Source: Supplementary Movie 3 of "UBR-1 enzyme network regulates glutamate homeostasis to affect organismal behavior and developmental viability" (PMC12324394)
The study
The authors examine what UBR-1, the worm counterpart of the protein affected in Johanson-Blizzard Syndrome, does in locomotion and development. They compare wild-type worms with ubr-1 mutants, both swimming in liquid and crawling on solid plates.

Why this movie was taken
It is the wild-type reference for crawling on solid media; ubr-1(tm5996) mutants were filmed in the same way in a separate movie. Adult animals were moved to fresh plates, allowed to crawl for 2 minutes, then filmed for 2 minutes with a colour camera on a stereoscope. There is a single panel, labelled "wild-type" in the opening frame. There are no fluorescent markers; this is ordinary transmitted light, in which the worms look dark. The movie is described as 2 minutes long; no clock is printed in the frames shown. The scale bar appears to read 200 pixels, with no length in µm given.

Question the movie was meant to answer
How do wild-type adult worms move when crawling on a solid plate?

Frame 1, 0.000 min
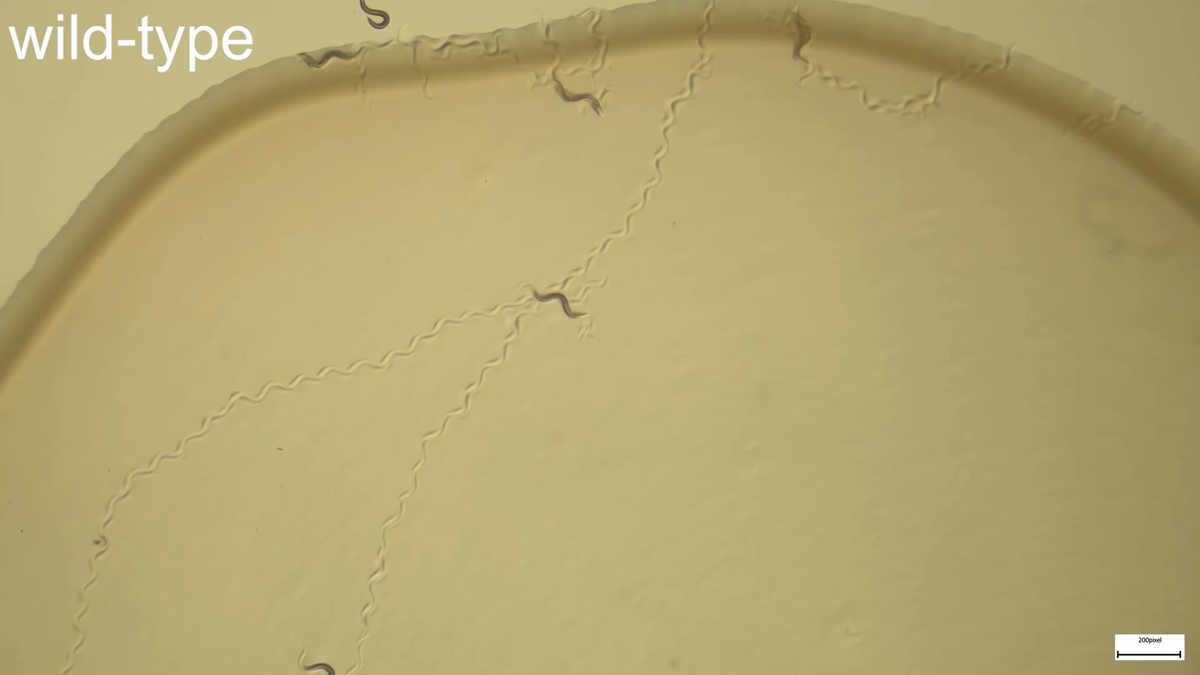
These adult C. elegans crawl by passing bends along the body: muscle contracts on one side while the opposite side relaxes, and friction with the gel surface turns the wave into thrust. From other work, excitatory cholinergic motor neurons drive the contraction and GABAergic ones relax the opposing muscle, B-type neurons serving forward movement and A-type reversal, under command interneurons such as AVB and AVA. UBR-1 is a ubiquitin ligase that marks proteins for degradation; earlier studies link its loss to altered glutamate signalling and stiff reversals. This film sets the wild-type reference for wave shape, travel and changes of direction.

About six worms are in view, several near a thick rim that is probably the edge of the bacterial lawn, where food and oxygen conditions often hold animals. The central worm holds a smooth S-shaped posture, with opposing bends along one body. The long, evenly undulating grooves in the surface record earlier travel, showing that bends have been passed along repeatedly with regular spacing and the body has followed its own path with little slip. Short spurs beside the central worm suggest recent reversals or head probing. One still frame cannot show direction or speed, so whether each animal is now advancing, reversing or pausing remains open.

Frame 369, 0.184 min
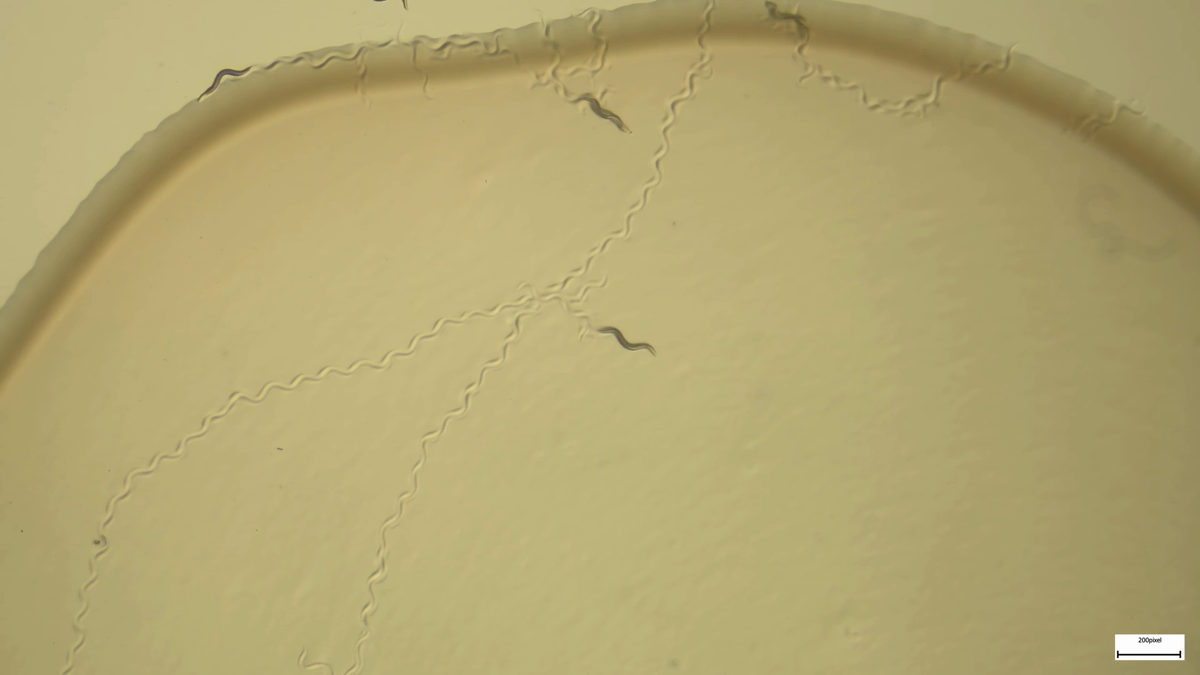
The worms are crawling by passing bends along the body, but at different rates. The left worm on the rim travels fastest, covering about 1.4 body lengths (measured along the body) in 11 seconds and leaving a fresh wavy groove behind it. The central worm advances little at first, then speeds up and ends about one body length away, its S-shaped bends changing phase as it leaves the track junction. This continuous travel is probably forward crawling driven by AVB and B-type motor neurons, although head and tail are not clear enough to exclude reversal. The central worm passes beyond the short spurs, so it may be resuming forward travel after an earlier reversal or probing bout.

The worm just inside the rim creeps less than half a body length, while the one on the rim to its right slides slowly by about half a length, its leading end turning outward across the rim. If the rim is the lawn edge, dopamine-dependent slowing on food, known from other work, could contribute, but the fast rim worm shows that location alone does not set speed.

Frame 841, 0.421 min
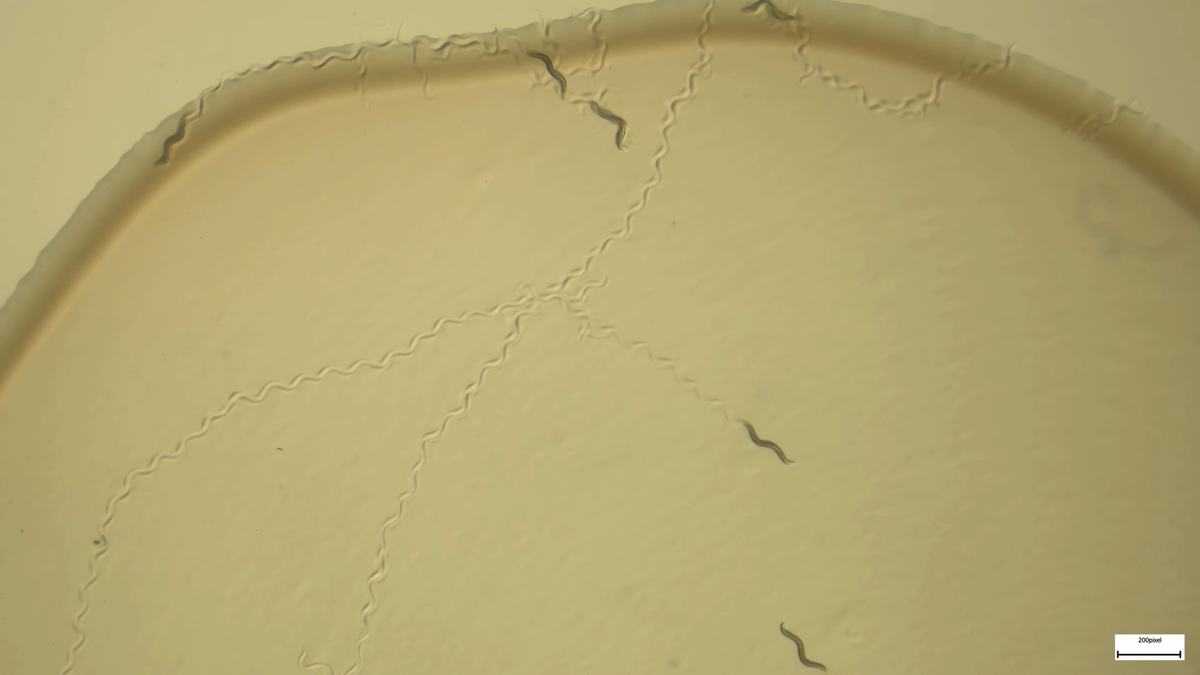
The central worm is now in a sustained run, sending bend after bend along its body without a visible stop or reversal. It covers about 2.3 body lengths in 14 seconds, at one beat per 2.5 seconds or so, and leaves one narrow, regularly waved track, so the body slides through its own bends with little slip. A run this long strengthens the case for forward crawling, since reversals are usually brief, and probably reflects steady AVB and B-type motor neuron activity.

Another worm arrives from outside the rim at 0.2 body lengths per second or more, slows to about 0.14 while crossing it, and to about 0.06 just inside, before it clearly reaches the worm ahead. Contact is therefore unlikely to be the main cause. If this is the lawn edge, food is a candidate: slowing within seconds of entry depends on serotonin in food-deprived worms, whereas dopamine-dependent slowing builds over minutes on food [PMC13401234]. Greater drag on the rim is another. The neighbour mostly stays in place while bending its leading end, perhaps dwelling or foraging. The formerly fast rim worm slows, moving about one body length, while a further worm crawls in from the lower edge. The same animal can therefore change speed within seconds.

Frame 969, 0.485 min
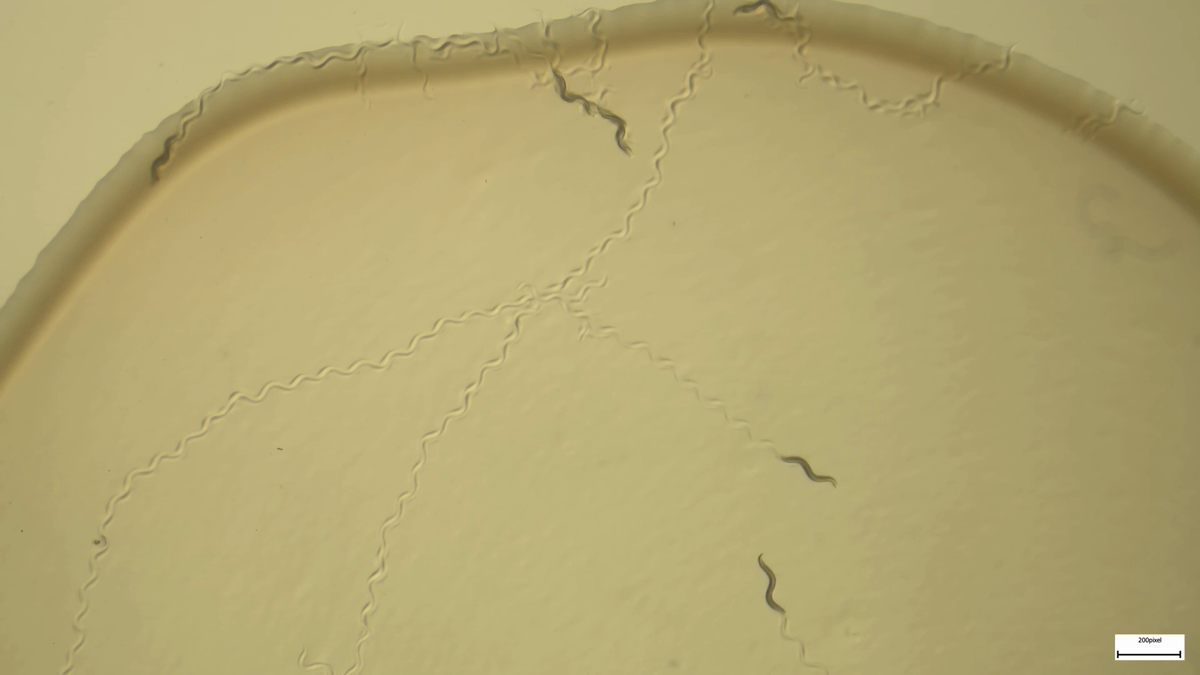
Two worms are running well inside the rim, each repeating a steady cycle of bends. The central worm's leading tip swings from one side to the other and back in about 2.5 seconds, roughly 0.4 Hz, and it advances about 0.65 body length in 4 seconds. The worm from the lower edge beats faster, about once every 2 seconds, covers nearly 0.9 body length and lays a fresh wavy track behind it. Neither visibly stops or reverses. Proprioceptive coupling, known from other work, probably helps pass each head bend backward along the body by activating the next B-type motor neurons.

The worms at the rim differ: the left one only creeps, and the right one mostly re-bends. The newcomer advances about a third of a body length until it meets its neighbour, which barely moves, so it had slowed before obvious contact; that weakens contact as the cause. But brisk runs inside the rim also weaken a simple slowing-on-food account, unless food is thicker at the edge or recent transfer has aroused these animals.

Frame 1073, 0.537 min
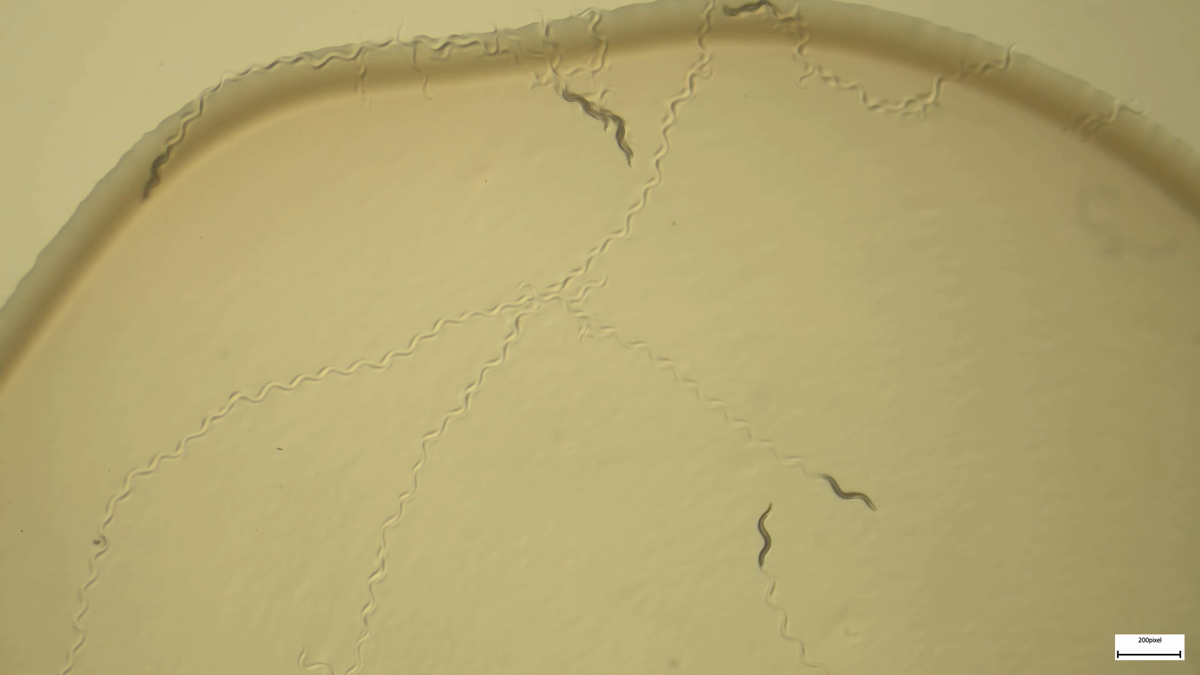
The two worms inside the rim keep running forward, each advancing about 0.6 body length in roughly 3 seconds without stopping or reversing. The lower worm's leading tip bends to one side, crosses over and returns in about 2 seconds, while the central worm again takes about 2.5 seconds. Their bends hold nearly still against the gel as the body slides through them, so the wave travels backward along the body about as fast as the animal advances. This similar rhythm probably reflects sustained forward drive, with head bending setting the beat. The lower worm approaches the central worm's track without yet reaching it or visibly altering course.

Rim worms stay slower: the left one creeps, and the right one slides about a quarter of a length. The newcomer slides farther alongside its neighbour, which inches ahead. Gentle touch to the rear can drive forward movement in other work, but the neighbour shows no clear escape burst, so this may be only slow foraging.

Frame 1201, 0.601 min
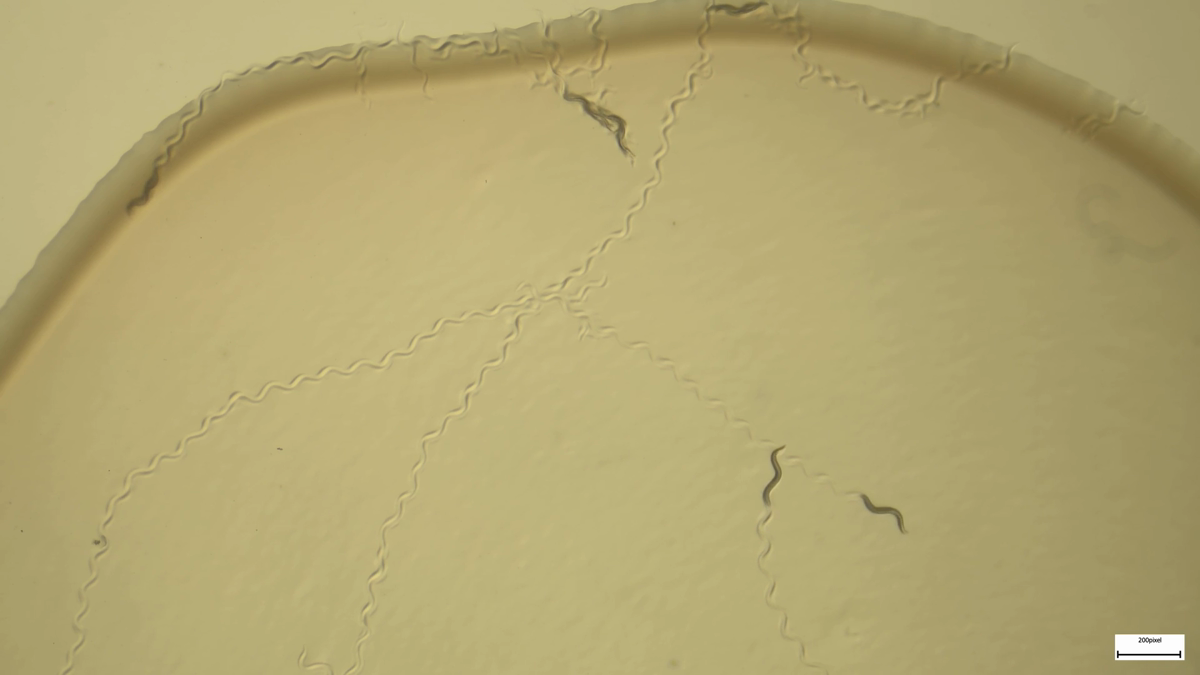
The two worms inside the rim are still moving forward, but their speeds now differ because the central worm hesitates. The lower worm covers about 0.75 body length in roughly 4 seconds, and its leading tip completes nearly two swings at about 2 seconds each. The central worm covers only about 0.55. Midway it holds its leading end bent to its left for about 1.5 seconds and barely advances for half a second of that time; the tip then crosses to the right and the run resumes without a reversal. A brief dip in forward drive, with head muscle on one side staying contracted, would fit; simple lengthening of one head-bend cycle could look similar.

The lower worm's tip reaches the central worm's track without visible pausing or withdrawal, so any cue left there has not interrupted its run so far.

The left rim worm creeps about a third of a body length, and the right one only about a tenth. The paired worms lie more closely alongside, and their leading tip draws back slightly, which could be a small withdrawal or simply head bending.

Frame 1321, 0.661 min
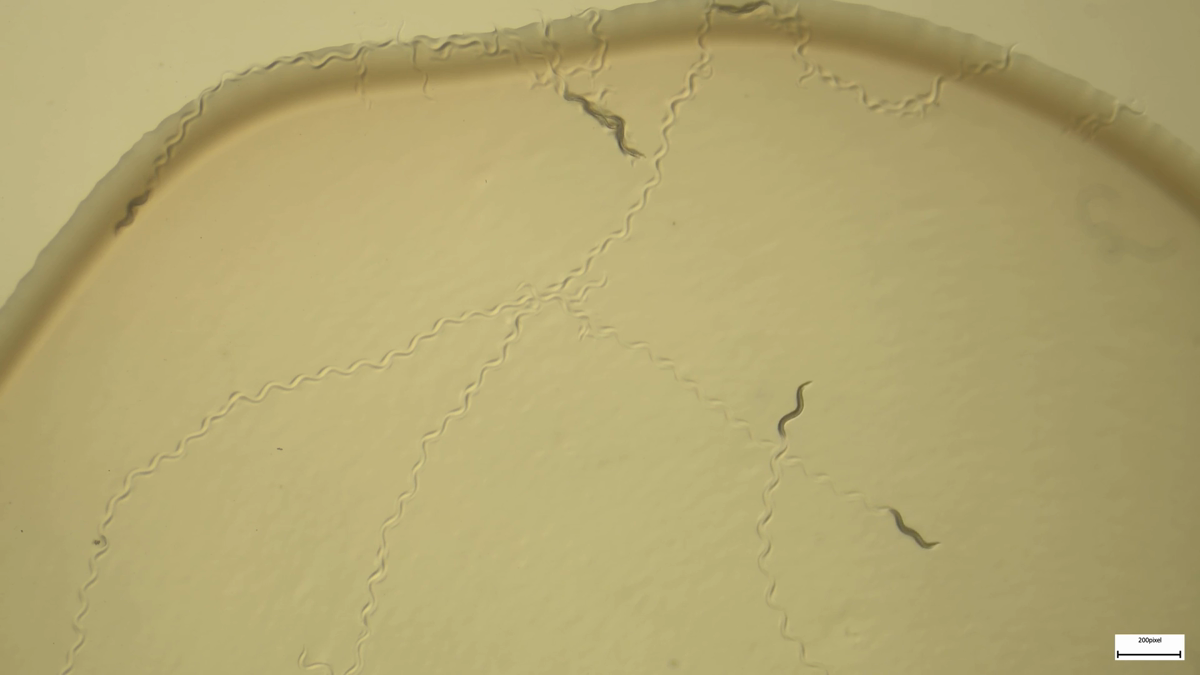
The two worms inside the rim keep crawling forward, and their difference in speed comes from both bending rhythm and distance gained per bend. The lower worm covers about 0.85 body length in 3.6 seconds while its leading tip completes about two swings, gaining about 0.45 length per cycle. The central worm covers about 0.4 length at roughly 2.75 seconds per cycle, gaining only about a third of a length each time. It has just hesitated, so some head swings may not be passing fully into the body, although slip could also play a part. Its tip again alternates sides, so the earlier one-sided hold was brief.

The lower worm carries its whole body across the central worm's track without stopping or following it, so neither the groove nor any cue left there redirects it. Its gentle curve to the right afterwards continues its earlier path.

The left rim worm creeps about a third of a length and the right one barely moves. The paired worms' leading tip extends again, favouring head bending over withdrawal.

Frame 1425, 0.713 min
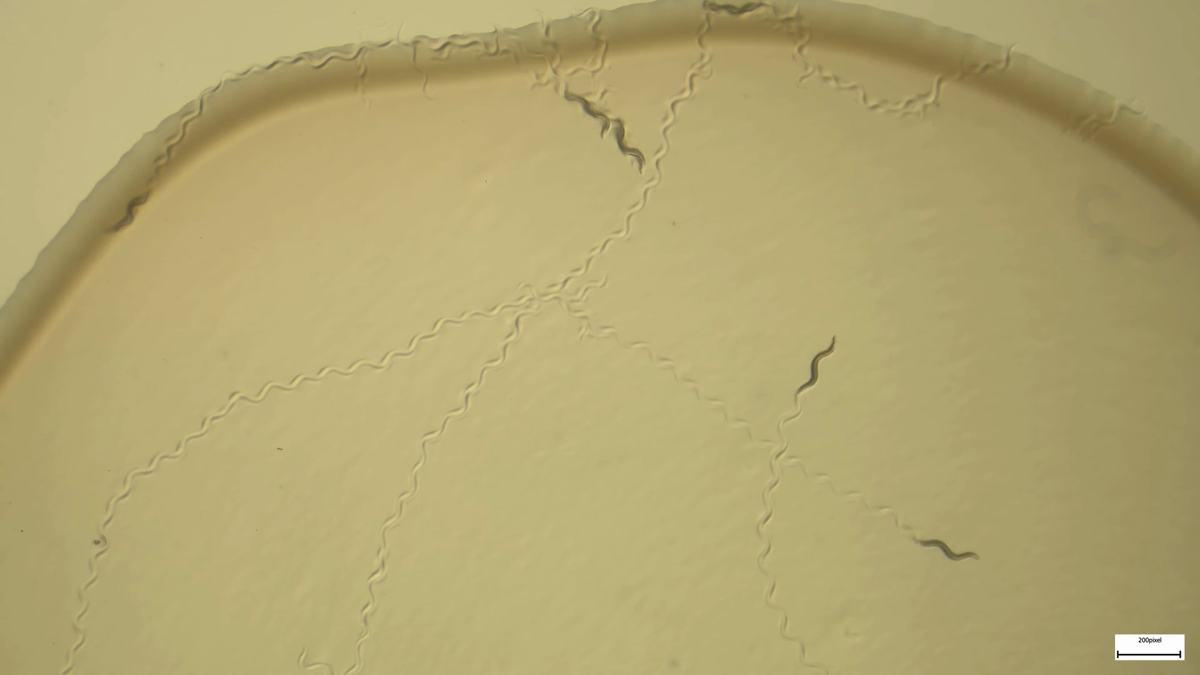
The two worms inside the rim continue forward, and their speeds have drawn closer together. In about 3 seconds the worm that crossed the track covers about 0.6 body length, slightly slower than before, while the central worm recovers from its hesitation and covers about 0.55. The crossing worm's tip swings about once per 2 seconds and the central worm's about once per 2.3 seconds, and each gains about 0.4 length per cycle. With the central worm again gaining a full stride from each bend, bend frequency accounts for most of the small difference in speed. Both paths curve slightly, the crossing worm to its right and the central worm to its left, by roughly 10 degrees, as a small bias in head and neck bending would produce.

The paired worms begin to spread apart: the leading tip advances about a fifth of a length while the rear end of the pair hardly moves. This gradual slide fits slow foraging better than touch-evoked escape. Both rim worms shift only slightly.

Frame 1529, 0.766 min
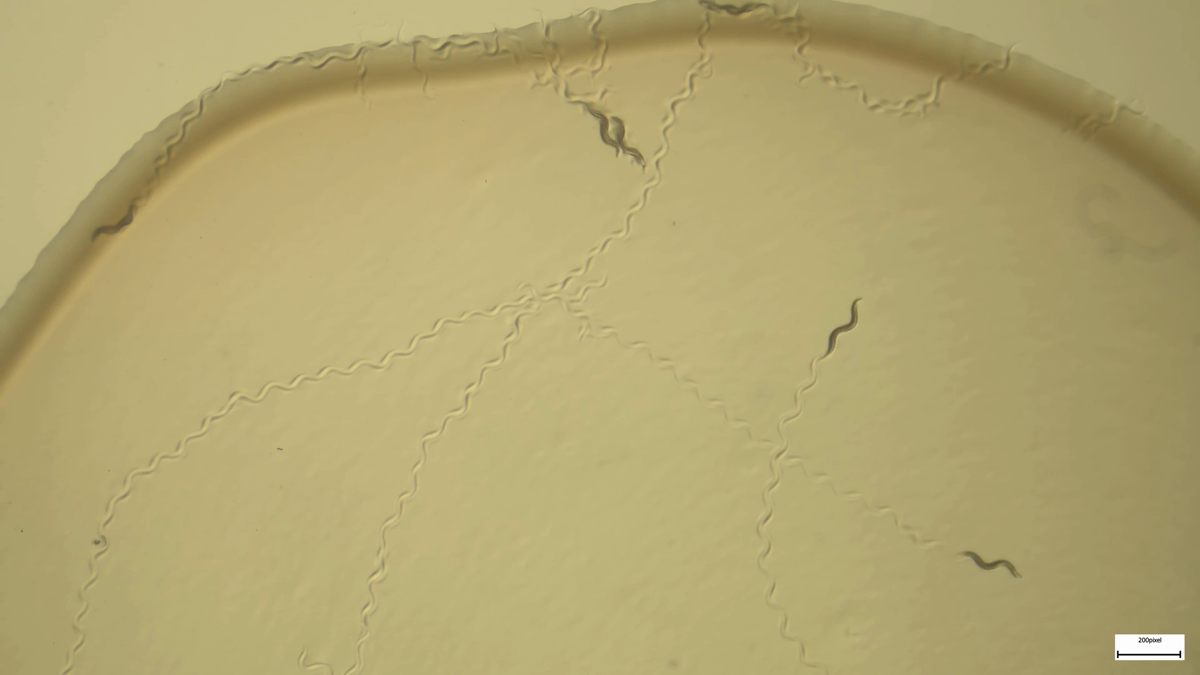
The two worms inside the rim keep running forward and now nearly match. Each advances about 0.6 body length in about 3 seconds, with its leading tip completing a little over one cycle at about 2.4 seconds. The worm that crossed the track has therefore slowed from its earlier 2-second rhythm and its speed has fallen with it, at a little under half a length per cycle. This again favours bending frequency as the main control of speed, probably through a modest change in forward drive.

The paired worms draw together again, so their earlier separation was brief: the trailing worm slides about a third of a length alongside its neighbour, whose leading tip barely moves. Their bodies briefly bow apart around a small gap, so close contact has not locked their bends together.

The left rim worm gains about a quarter of a length and steers outward across the rim, while the right one shifts only slightly. Neither has left the rim.

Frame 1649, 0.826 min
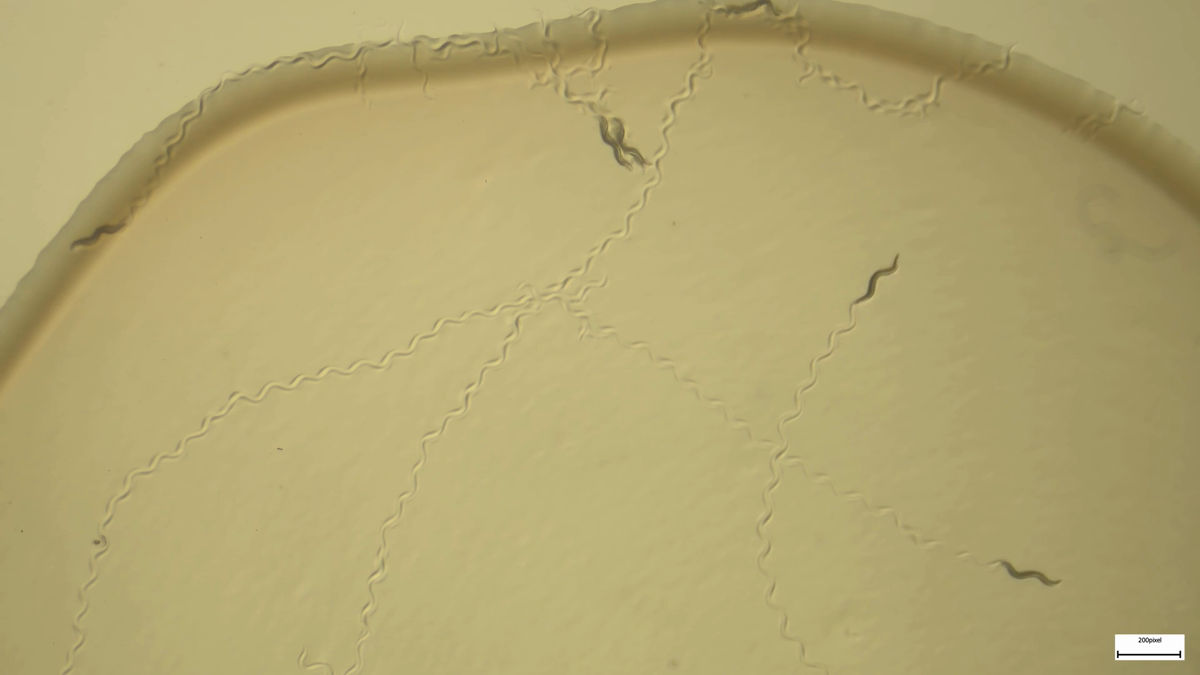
The right rim worm reverses: in the last 3 seconds or so of the interval its whole body slides back along its own groove by about a fifth to a quarter of a length, its trailing end dipping into the bend it had left behind. A switch from B-type to A-type motor neuron drive would explain this; nothing visible provokes it.

The two worms inside the rim stay in forward crawling, but their bending rhythms separate again and their speeds follow. The worm that crossed the track covers about 0.7 body length in 3.6 seconds, its leading tip back to about one swing per 2 seconds. The central worm covers about half a length at roughly 2.7 seconds per swing. Each gains about 0.4 length per cycle, so small fluctuations in forward drive to the head and body motor circuit could retune the beat while leaving thrust per bend similar.

The trailing worm of the pair slides forward by about a third of a length while its neighbour stays nearly in place, bringing their leading tips almost level. Contact does not stop the mover, nor does it visibly provoke escape in its neighbour. The left rim worm gains about 0.3 length, still heading outward.

